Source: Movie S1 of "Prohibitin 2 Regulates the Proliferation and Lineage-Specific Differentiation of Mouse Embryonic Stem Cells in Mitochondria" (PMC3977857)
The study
PHB2 is a protein found mainly in mitochondria. The authors raise or lower its level in mouse ES cells and examine survival, growth, differentiation and mitochondria.

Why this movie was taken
It is one of four time-lapse movies of mitochondria in living ES cells. These are EBRTcH3 mouse ES cells carrying a PHB2 transgene that is switched on when tetracycline (Tc) is absent. Here they were cultured without Tc for 4 days, so extra PHB2 is expressed; Movie S2 shows the same line with Tc (transgene off). Movies S3 and S4 concern PHB2 knockdown and its control. All four share one caption; this file was matched to S1 by its label and file order. Single panel, confocal microscope. Red marks mitochondria; the dye is not named for the movies (MitoTracker is used elsewhere in the paper). 60 frames, about 5 s apart, printed clock 0 to 4 min 55 s. Scale bar 5 µm.

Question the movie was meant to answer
What are the size, shape, arrangement and movement of mitochondria in ES cells expressing extra PHB2, and do they differ from those in control cells?

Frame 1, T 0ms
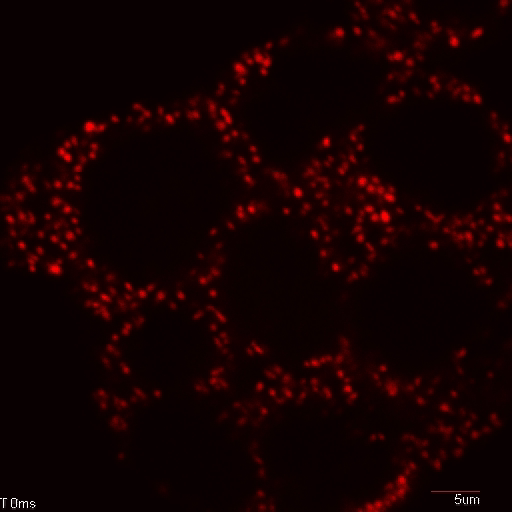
These mouse ES cells form a tight colony, each with a large nucleus (the unstained ovals, up to about 15 µm across) and little cytoplasm, so their mitochondria are squeezed into thin perinuclear rims and thicker pockets where neighbours meet. Cell borders are unlabelled, so the mitochondria in those pockets can't be confidently assigned to one cell.

In other cells, mitofusins and OPA1 fuse mitochondria, DRP1 divides them, and motors carry them along microtubules. PHB2 assembles with PHB1 into ring complexes in the inner membrane, which protect long OPA1 and support cristae; losing PHB2 typically fragments the network. Here the transgene has been on for four days, so the movie probes an established excess of PHB2, not its onset: does it alter mitochondrial shape, placement or motion?

At the start, the mitochondria are mostly separate grains, roughly 0.5–1 µm wide, with some short rods and pairs, and no extended network. One pocket beside the large nucleus at the colony edge is packed with them, while other parts of its rim hold a single row. Small, round perinuclear mitochondria are usual in pluripotent cells, so this pattern alone cannot be credited to PHB2; the Tc control must decide. A thin optical section may also cut longer tubules into dots.

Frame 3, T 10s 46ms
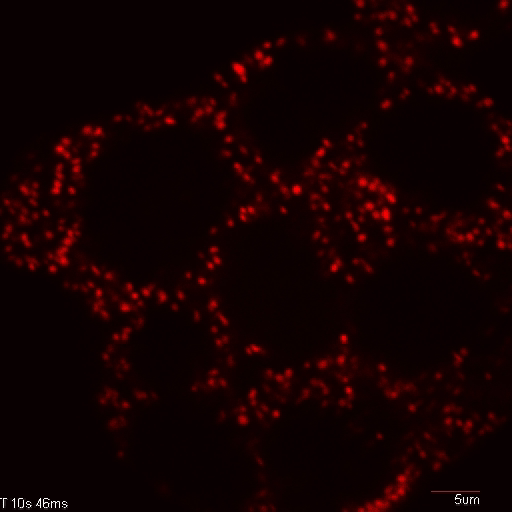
The mitochondria are being shuffled within their pockets while the colony keeps its layout: nuclei and rims hold their places, but many grains have shifted by a fraction of a micrometre to about 1 µm in 10 s. The packed pocket beside the edge nucleus reorganises most. Its scattered grains give way to two short rows on the nuclear side, roughly 2–4 µm long. The lower row is already recognisable at 5 s, and the upper one becomes clear by 10 s. Individual beads remain visible in the rows, so this looks like alignment rather than fusion into tubules.

Grains probably gather along shared microtubules, although cytoplasmic jostling or movement into the optical section could produce the same rows, and 5 s sampling leaves many identities uncertain. Not all are equally mobile: a bright mitochondrion where several cells meet barely moves, perhaps because it is tethered or confined. Excess PHB2 therefore has not immobilised the mitochondria, but only the Tc control can show whether it changes their motion.

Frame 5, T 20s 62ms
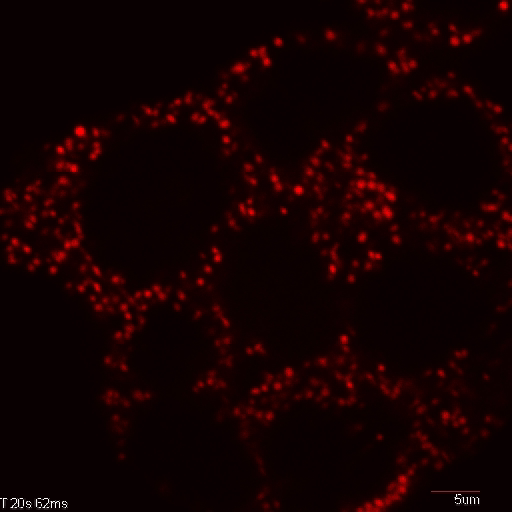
The mitochondrial rows beside the edge nucleus prove short-lived, supporting the earlier reading of alignment over fusion. The upper row shortens and tilts by 15 s and has dispersed by 20 s. The lower row is still intact at 15 s, then breaks into separate clumps. Meanwhile a looser row, about 4 µm long, assembles between the central nucleus and the one below it, and the string of grains between the two upper nuclei gathers into a cluster. The mitochondria are probably engaging and releasing microtubule tracks, although cytoplasmic stirring or focal drift of individual grains could contribute.

One mitochondrion at the pocket's upper end becomes brighter and rounder almost in place by 20 s. An equally bright body lay about 1 µm from this spot at 0 and 5 s, and only dim grains were there at 10 and 15 s, so one organelle dipping out of focus and back is the simplest reading; overlap or fusion cannot be excluded. The bright mitochondrion at the multicellular junction still hardly moves, so confined and mobile organelles coexist. The population remains predominantly granular, with no lasting network.

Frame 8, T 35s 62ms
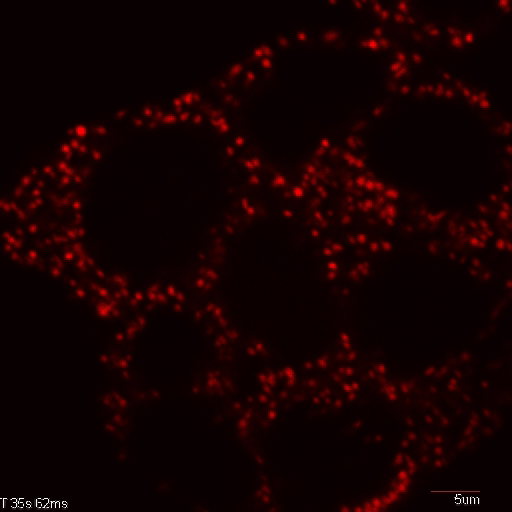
The mitochondria keep regrouping within their pockets, now also lining up along the lower flank of the edge nucleus. By 30 s, narrow, nearly parallel strands about 3 µm long run tangentially beside this nucleus; by 35 s they look more beaded, and a bright clump has gathered where the pocket narrows toward the small cell below. Shared microtubules curving around the nucleus would explain the common orientation. The strands are smoother than the earlier rows, so brief tubules or end-to-end contacts are possible, as is smearing of moving grains during the scan; neither fusion nor division is established.

The enlarged round mitochondrion at the pocket's upper end stays bright and almost still for the whole 15 s while its neighbours rearrange. That argues against a fleeting overlap, though not against a swollen organelle, a lasting fusion product or a tight cluster. The bright mitochondrion at the multicellular junction is equally immobile, so some organelles are apparently anchored or confined while others move. The population stays mainly granular.

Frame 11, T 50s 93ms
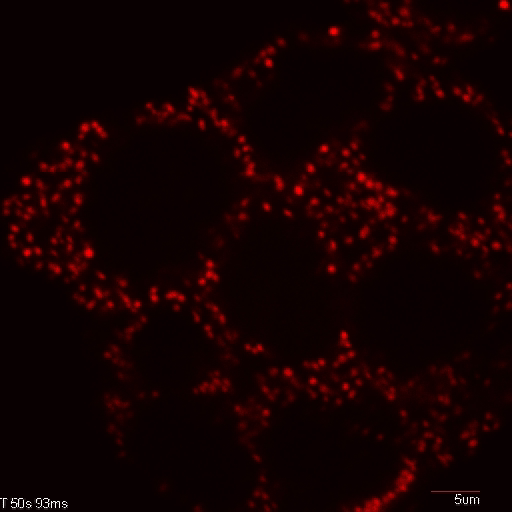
The mitochondria keep exchanging places within the edge cell's pocket, and bright ones linger without staying fixed. The round body at the pocket's upper end holds until 40 s, dims and stretches by 45 s, and by 50 s an arch of small grains occupies its place. A renewed dip out of focus, with neighbours moving in, or the unpacking of a tight cluster fits this better than a lastingly swollen organelle; division remains possible.

Meanwhile a bright mitochondrion appears against the nuclear edge lower in the pocket by 40 s. It may be a grain that lay about 1.4 µm away at 35 s, or a dimmer, nearer one coming into focus. It then creeps about 0.9 µm along the nuclear edge in 10 s, a slow, steady drift that local cytoplasmic flow or a slow motor-driven walk could produce. The clump where the pocket narrows loosens into grains and short rods, and the strands beside it do not persist, which again favours transient alignment. Mitochondria between the two upper nuclei now form a longer beaded file, as narrow cytoplasm or shared microtubules would impose. The junction mitochondrion still barely moves.

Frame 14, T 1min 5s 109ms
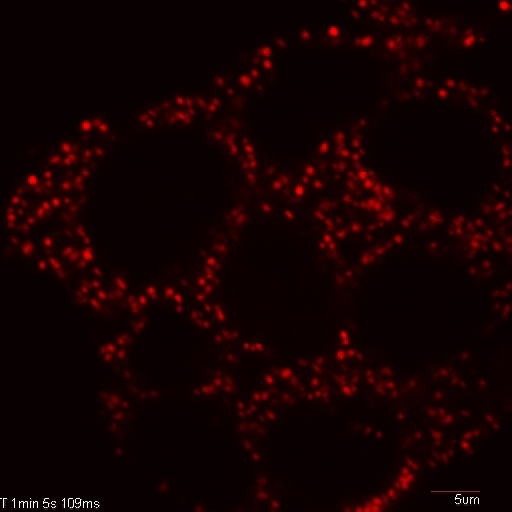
The mitochondria continue to fall into temporary files, now both across the cytoplasm and around the nuclei. In the edge cell's pocket, grains line up obliquely from the outer margin toward the nucleus. The file is short at 55 s and reaches about 4 µm by 1 min 5 s, while another lengthens between the edge and central nuclei as a compact clump spreads out. Beads stay distinct in both. Microtubules running in different directions would explain these orientations, though in the narrow gap confinement alone could do it. Meanwhile, the file between the two upper nuclei separates from the grains over the edge nucleus, so its alignment is again temporary.

A bright round body is back at the pocket's upper end by 55 s and stays, close to where it dimmed. One organelle leaving and re-entering focus now fits better than an unpacked cluster, though grains regrouping could look alike. After its slow creep the nuclear-edge mitochondrion settles, staying within about 0.3 µm for the last 10 s, and the junction one has hardly moved since the start, so local retention persists amid traffic.

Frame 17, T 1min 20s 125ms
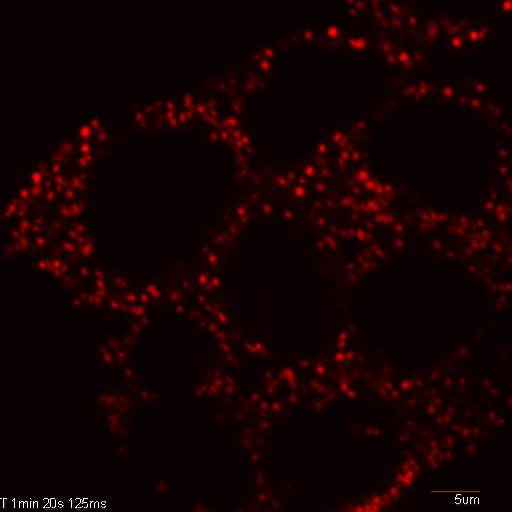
The mitochondria keep trading one alignment for another, and the longest clear file so far now forms over the upper flank of the edge nucleus. The oblique file in the pocket is already broken up by 1 min 10 s. By 1 min 15 s, grains run from the outer margin down toward the gap between the two upper nuclei, and at 1 min 20 s this line of about 7 µm is still recognisable. It follows the nuclear contour, as shared microtubules or the narrow cytoplasm would impose. Most beads stay distinct, but one smoother stretch could be a short tubule, end-to-end contact or motion smear, so fusion remains unproven.

The round body at the pocket's upper end persists while its companions change: it adjoins an arc of grains at 1 min 10 s, then heads a short file along the nucleus at 1 min 20 s. The mitochondrion parked against the nuclear edge stays within about 0.5 µm but dims, perhaps drifting out of focus. The junction mitochondrion remains fixed, so retention still differs between individual organelles.

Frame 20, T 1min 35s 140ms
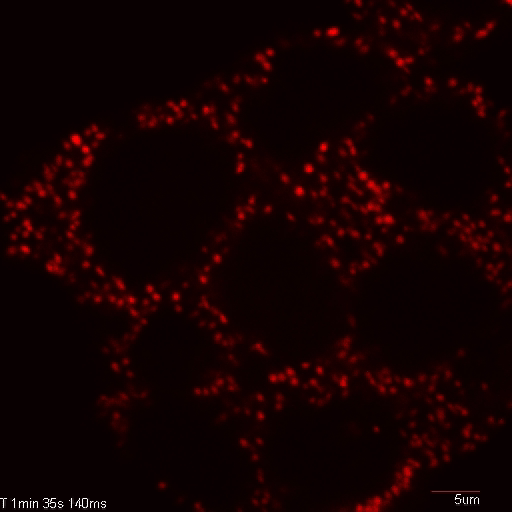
The edge cell's mitochondria now show slow drift as well as parking and shuffling. The round body at the pocket's upper end moves in small, consistent steps along the outer margin, away from the pocket's tip, covering about 1.2 µm in 15 s, while the grain just inside it hardly shifts. That differential motion argues against drift of the whole cell and shows that the round body is not firmly anchored; a slow motor-driven walk or local cytoplasmic flow could move it.

The long file over the upper flank breaks into clusters by 1 min 30 s, including its smoother stretch, which weakens the case for a stable tubule there. Grains instead line the nucleus's lower flank in a file of about 6 µm. Lower in the pocket, several grains briefly make a branched figure at 1 min 30 s, then gather into a clump, so contact is likelier than a lasting junction. A bright mitochondrion on the outer margin fades by 1 min 35 s, probably leaving focus. The nuclear-edge mitochondrion, settled within about 0.6 µm for some 40 s, and the junction one stay put.

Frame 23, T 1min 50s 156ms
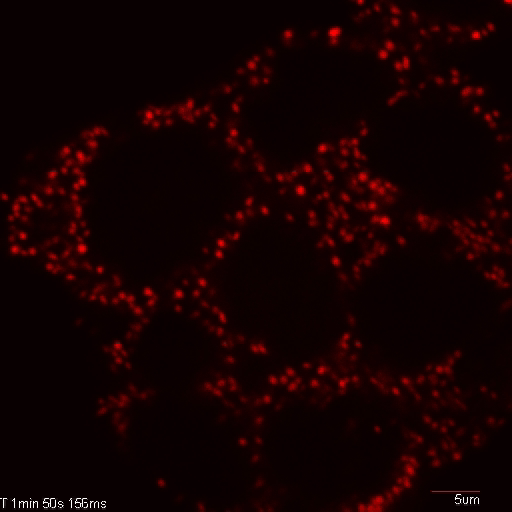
The edge cell's mitochondria redistribute toward the two sides of their pocket. Grains gather along the nucleus in a beaded column of about 7 µm and along the outer margin, while the cytoplasm between them thins to a few dim grains, leaving a gap roughly 3 µm across. Mitochondria probably moved onto tracks at the pocket's edges, but grains leaving focus or an unstained organelle pushing in could also open the gap.

The round body reverses. It creeps back toward the pocket's tip by about 0.4 µm per 5 s until 1 min 45 s, dimming and losing its outline among the grains there. A back-and-forth walk suits an organelle carried by opposing motors or a cytoplasmic eddy better than steady flow in one direction. The nuclear-edge mitochondrion stays within about 1 µm and brightens again, favouring focal drift over lasting loss of dye for its earlier dimming.

Beside the central nucleus, a smooth strand of about 2–3 µm keeps its place for most of the 15 s. It is a better candidate for a short tubule than the earlier files, though touching grains remain possible. The junction mitochondrion is still fixed.

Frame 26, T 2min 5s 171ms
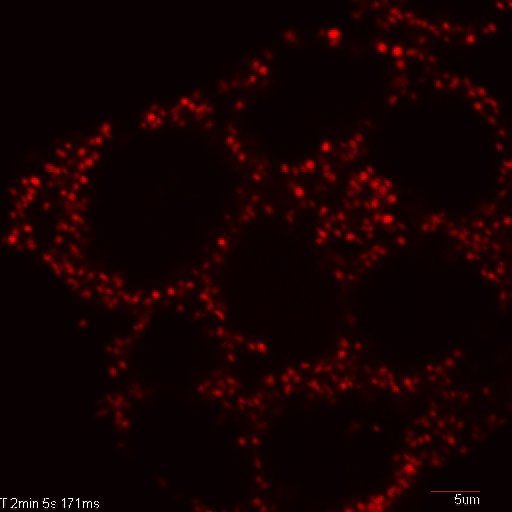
The edge cell's mitochondria keep their two-sided arrangement for another 15 s, but individual members are replaced, so the layout outlasts any one organelle's stay. The column along the nucleus broadens from nearly single file to a band two or three grains wide, while the gap on its outer side stays sparsely occupied. That persistence makes an unstained obstacle or a real lack of tracks likelier than chance loss of focus. The long-parked nuclear-edge mitochondrion dims by 1 min 55 s and can no longer be identified by 2 min; it left either its site or the focal plane. Meanwhile another becomes conspicuous on the outer margin and stays for about 10 s, so pausing sites turn over.

Below the nucleus, many mitochondria now look like short rods sharing one oblique tilt, probably following common microtubules, though motion smear could contribute. The strand beside the central nucleus persists but looks beadier at its upper end, weakening the tubule reading. The junction mitochondrion barely moves.

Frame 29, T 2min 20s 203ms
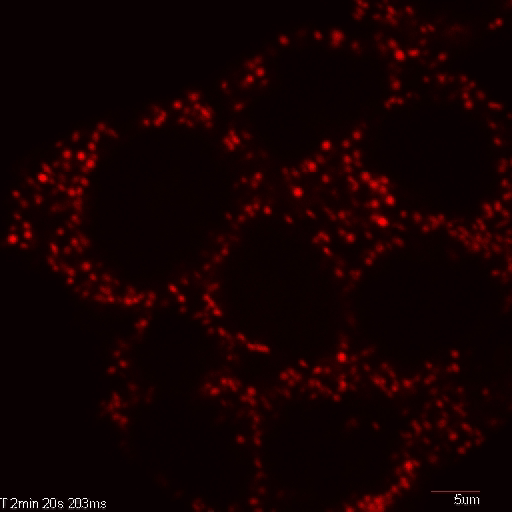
Two mitochondria beneath the central nucleus draw into what may be a short tubule. They are separate beads at 2 min 5 s, then appear as a rod by 2 min 15 s, and by 2 min 20 s the rod is smooth, about 2 µm long and follows the nuclear contour. This is a better fusion candidate than the earlier beaded files, but end-to-end contact, or one tubule tilting into the section, would look the same. The older strand beside this nucleus also persists.

The edge cell keeps its two-sided layout and sparse gap, with membership still turning over. A mitochondrion brightens at the nuclear edge by 2 min 15 s and is no longer identifiable 5 s later, through movement or loss of focus. On the nucleus's opposite flank, grains form a loose file of about 7 µm in the narrow cytoplasm toward the central cell. The shared oblique tilt below the nucleus largely dissolves, so that alignment was also transient. The junction mitochondrion remains parked.

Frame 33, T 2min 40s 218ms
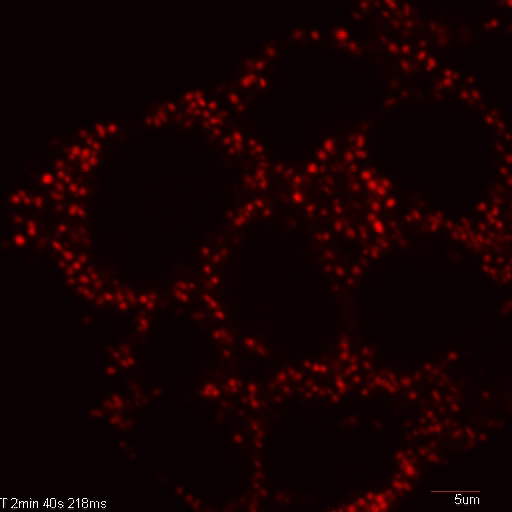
The edge cell's mitochondria link up into a longer file between the two upper nuclei. At 2 min 20 s separate clumps lie along this narrow cytoplasm; by 2 min 40 s grains run almost continuously around the edge nucleus for roughly 10 µm. Beads remain distinct, so recruitment onto shared tracks or confinement explains this better than fusion. In the pocket, the sparse gap begins to refill by 2 min 30 s, and three grains line up across it by 2 min 35 s, so it is not closed to mitochondria, which weakens the idea of a permanent obstacle.

The candidate tubule beneath the central nucleus resolves into two beads from about 2 min 30 s. That makes my fusion reading less likely: contact followed by separation fits, although brief fusion and division or tilting remain possible.

A different bright mitochondrion, at the junction below this nucleus, dims by 2 min 35 s and cannot be picked out by 2 min 40 s. It had been bright there for only about 35 s, so it was a visitor or passed through focus. The long-parked mitochondrion at the junction between the edge, central and upper nuclei still holds its place.

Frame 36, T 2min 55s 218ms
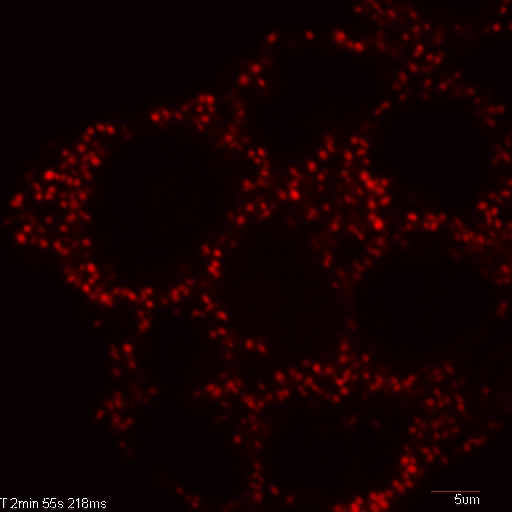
The edge cell's mitochondria move back into the sparse part of their pocket, so the two-sided layout that had lasted for nearly a minute is fading. By 2 min 55 s, grains are scattered across much of the former gap, further weakening the idea of a permanent obstacle. Movement from the flanking tracks or into focus could fill it.

The bright body on the outer margin stays within about 0.5 µm while its neighbours change: it heads a short file along the pocket at 2 min 45 s, then one pointing toward the nucleus at 2 min 55 s. Parked organelles may sit where tracks cross, though chance contacts are possible.

The long file between the two upper nuclei breaks into clusters by 2 min 50 s, again favouring transient alignment. On the nucleus's lower flank, a smooth rod of about 2 µm could be a tubule or touching grains. The pair beneath the central nucleus remains separate, supporting contact over lasting fusion.

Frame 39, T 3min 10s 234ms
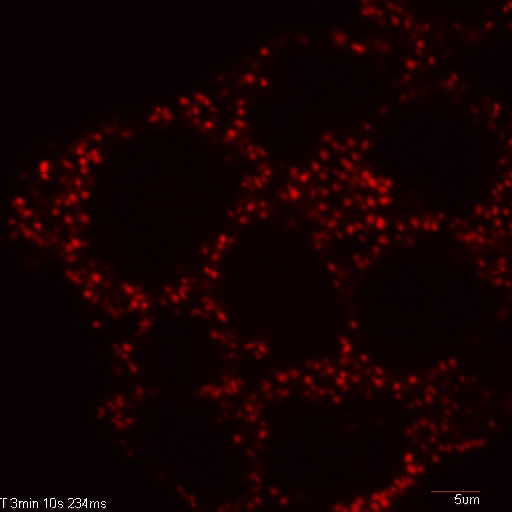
The edge cell's mitochondria partly withdraw from the middle of their pocket again. Grains fill it almost evenly at 3 min, but by 3 min 10 s more of them lie in a column along the nucleus or an arc along the outer margin. The clearing is smaller than the earlier one: the middle keeps about 80% of the flanks' signal, against about 60% around 2 min. Tracks at both edges or a yielding unstained organelle would fit, but a change this modest could also be chance or focal shift.

The bright outer-margin body loses its file and cannot be singled out at 3 min. A bright pair appears nearby at 3 min 5 s and becomes an upright body about 1.7 µm long. Contact, fusion or a changed viewing angle could explain it, and its link to the earlier body is uncertain.

The smooth rod on the nucleus's lower flank shortens, then gives way to separate grains by 3 min 5 s. Touching grains therefore look likelier than a stable tubule, though division is possible. Where the edge cell meets the cell above it at the colony margin, mitochondria hold a loose ring about 3 µm across for 10 s, perhaps around an unstained organelle. The population remains granular.

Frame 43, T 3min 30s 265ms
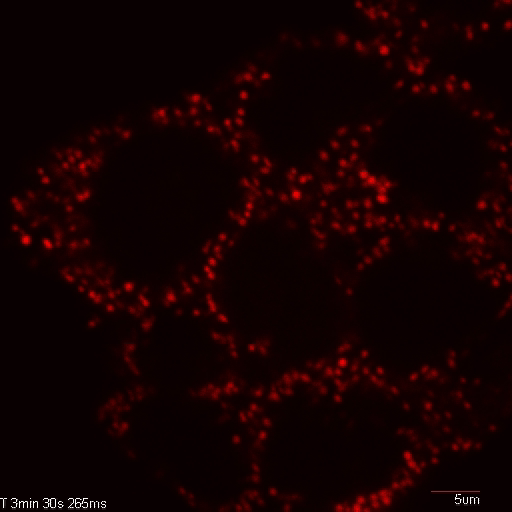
The edge cell's mitochondria crowd at the pocket's upper end while the column along the nucleus thins. The column is still recognisable at 3 min 25 s; by 3 min 30 s few bright grains are left in it, and many others form a cluster about 5 µm wide at the upper end. The two-sided layout is thus temporary, as expected if the mitochondria repeatedly leave and rejoin tracks. The brightest upper grains dim by about a quarter over the same interval, so part of the change is probably loss of focus.

The upright outer-margin body tilts at 3 min 15 s, showing a dimmer bead at one end, and is no longer identifiable 5 s later. Touching grains seem likelier than a stable fused organelle; departure from focus or division would also fit. Two other bright mitochondria show farther along this margin, at 3 min 20 s and 3 min 25 s, and stay nearly still. The first lies close to where an equally bright one sat from about 2 min 5 s to 2 min 55 s, so either it has come back into focus or a pausing site has been reoccupied.

Between the edge and central nuclei, grains straighten into a beaded file, consistent with shared tracks or confinement. A bright mitochondrion also appears at the junction below the central nucleus by 3 min 25 s; the former occupant may have returned to focus, but its identity is uncertain.

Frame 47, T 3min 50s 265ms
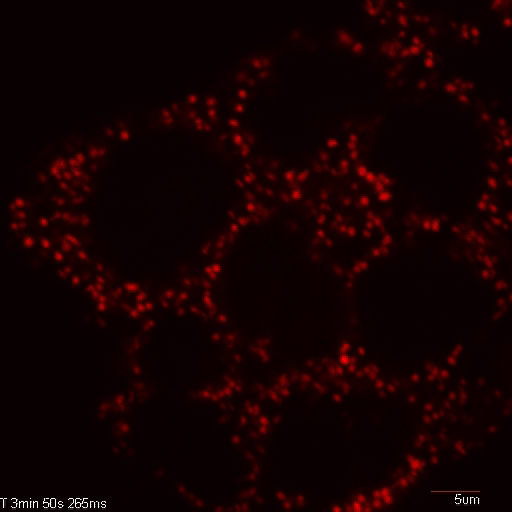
The edge cell's mitochondria keep their crowd at the pocket's upper end for the full 20 s, but rearrange within it. The crowd tightens and brightens on its outer side by 3 min 45 s, then opens into a small arc of beads by 3 min 50 s. Below it, grains spread through the once-sparse zone and form short rows, up to about 4 µm long, pointing outward from the nucleus. Microtubules crossing the pocket would explain this change of orientation, though chance alignment is possible.

Beneath the nucleus, a bright round mitochondrion becomes a rod about 1.5 µm long by 3 min 35 s and keeps that shape for 15 s. Fusion, lasting contact or a tubule turning into view all fit. A short strand beside the central nucleus also persists, so the granular population probably includes a few stable short tubules. The file between the edge and central nuclei breaks into clumps, while bright mitochondria on the outer margin remain parked but dimmer.

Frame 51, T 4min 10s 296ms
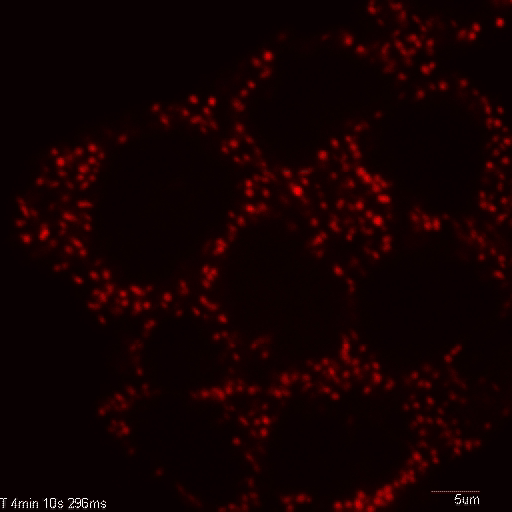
The edge cell's mitochondria disperse their crowd, regroup and spread again while staying in the same pocket, so it behaves more like a meeting place than a fixed aggregate. It loosens by 3 min 55 s, gathers around a bright spot on the outer side at 4 min and a compact cluster at 4 min 5 s, then separates into distinct grains by 4 min 10 s. The bright spot was therefore probably overlapping or touching grains, though focal shifts could contribute. The outward-pointing rows below are already lost by 3 min 55 s.

Lower in the pocket, one rod stays within about 1 µm for 20 s, looks roughly 2.5 µm long at 4 min, then shortens. Together with the strand still beside the central nucleus, it supports a minority of short tubules; tilting or brief end-to-end contact could explain the length change.

The bright mitochondrion at the junction below the central nucleus holds until 4 min 5 s, then gives way to an upright rod, by contact, movement or refocusing.

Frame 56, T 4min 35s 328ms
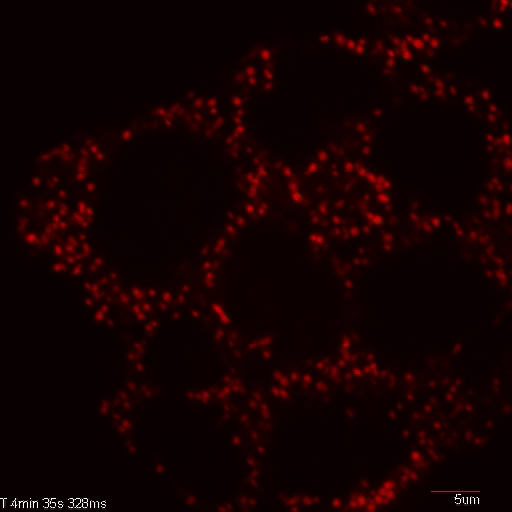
A short mitochondrial tubule now slides along the narrow cytoplasm beside the central nucleus and meets a parked neighbour. At 4 min 10 s the strand there is smooth, gently curved and about 2.2 µm long, and a dark gap separates it from an oval grain lying ahead of it. It straightens and moves about 1.1 µm along the nuclear contour by 4 min 20 s, while the grain stays within about 0.3 µm. From 4 min 25 s to 4 min 35 s the two form one continuous rod of about 2.5 µm. Motor transport on a microtubule would explain the axial slide; the smooth join could be end-to-end contact, partial overlap or a true fusion, which this marker cannot separate.

The edge cell's mitochondria shift out of the upper pocket: a beaded column forms along the nucleus by 4 min 25 s, and grains then crowd the lower pocket, leaving the upper middle sparse. A bright outer-margin mitochondrion and an isolated grain in the thin upper rim barely move. The upright rod at the junction below the central nucleus looks like two touching grains by 4 min 25 s and then breaks up, so contact explains it better than a tubule. Mobile and parked organelles thus still coexist in a mainly granular population.

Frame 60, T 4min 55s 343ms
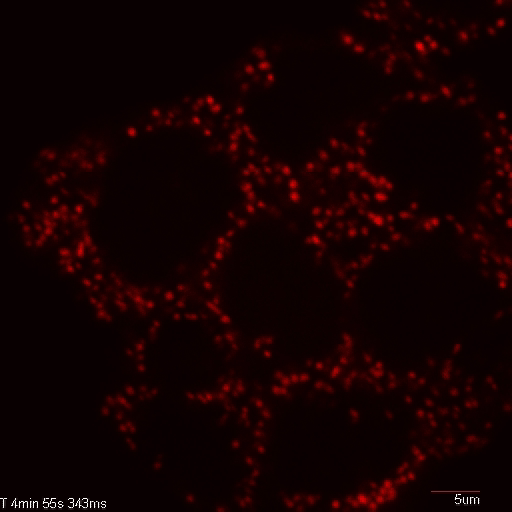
The tubule beside the central nucleus parts from the grain it had met. The joint between them narrows by 4 min 40 s and opens into a clear gap by 4 min 55 s, with the strand drawing back by roughly half a micrometre and dimming while the grain keeps its place. The two were therefore joined for only about 15–20 s, as brief end-to-end contact or a short-lived fusion would give; in HeLa cells and fibroblasts, fusion is often soon followed by division [PMC3359327]. Only exchange of contents could tell these apart, and tilting of the strand may add to its dimming.

The edge cell's mitochondria stay unevenly spread to the end, crowding the lower pocket while those at its upper end turn faint and blurred from about 4 min 45 s. Grains lower in the same pocket stay sharp, so this part of the cytoplasm probably slipped out of focus, which need not mean emptying or lost membrane potential. Between the edge and central nuclei, clumps straighten into a beaded file of about 7 µm by 4 min 50 s, again consistent with shared tracks or confinement. The isolated upper-rim grain still moves little.

Over nearly five minutes, these PHB2-expressing cells keep mainly granular, perinuclear mitochondria that shuffle, pause and align briefly without building a lasting network. Whether extra PHB2 causes any of this requires the Tc control.

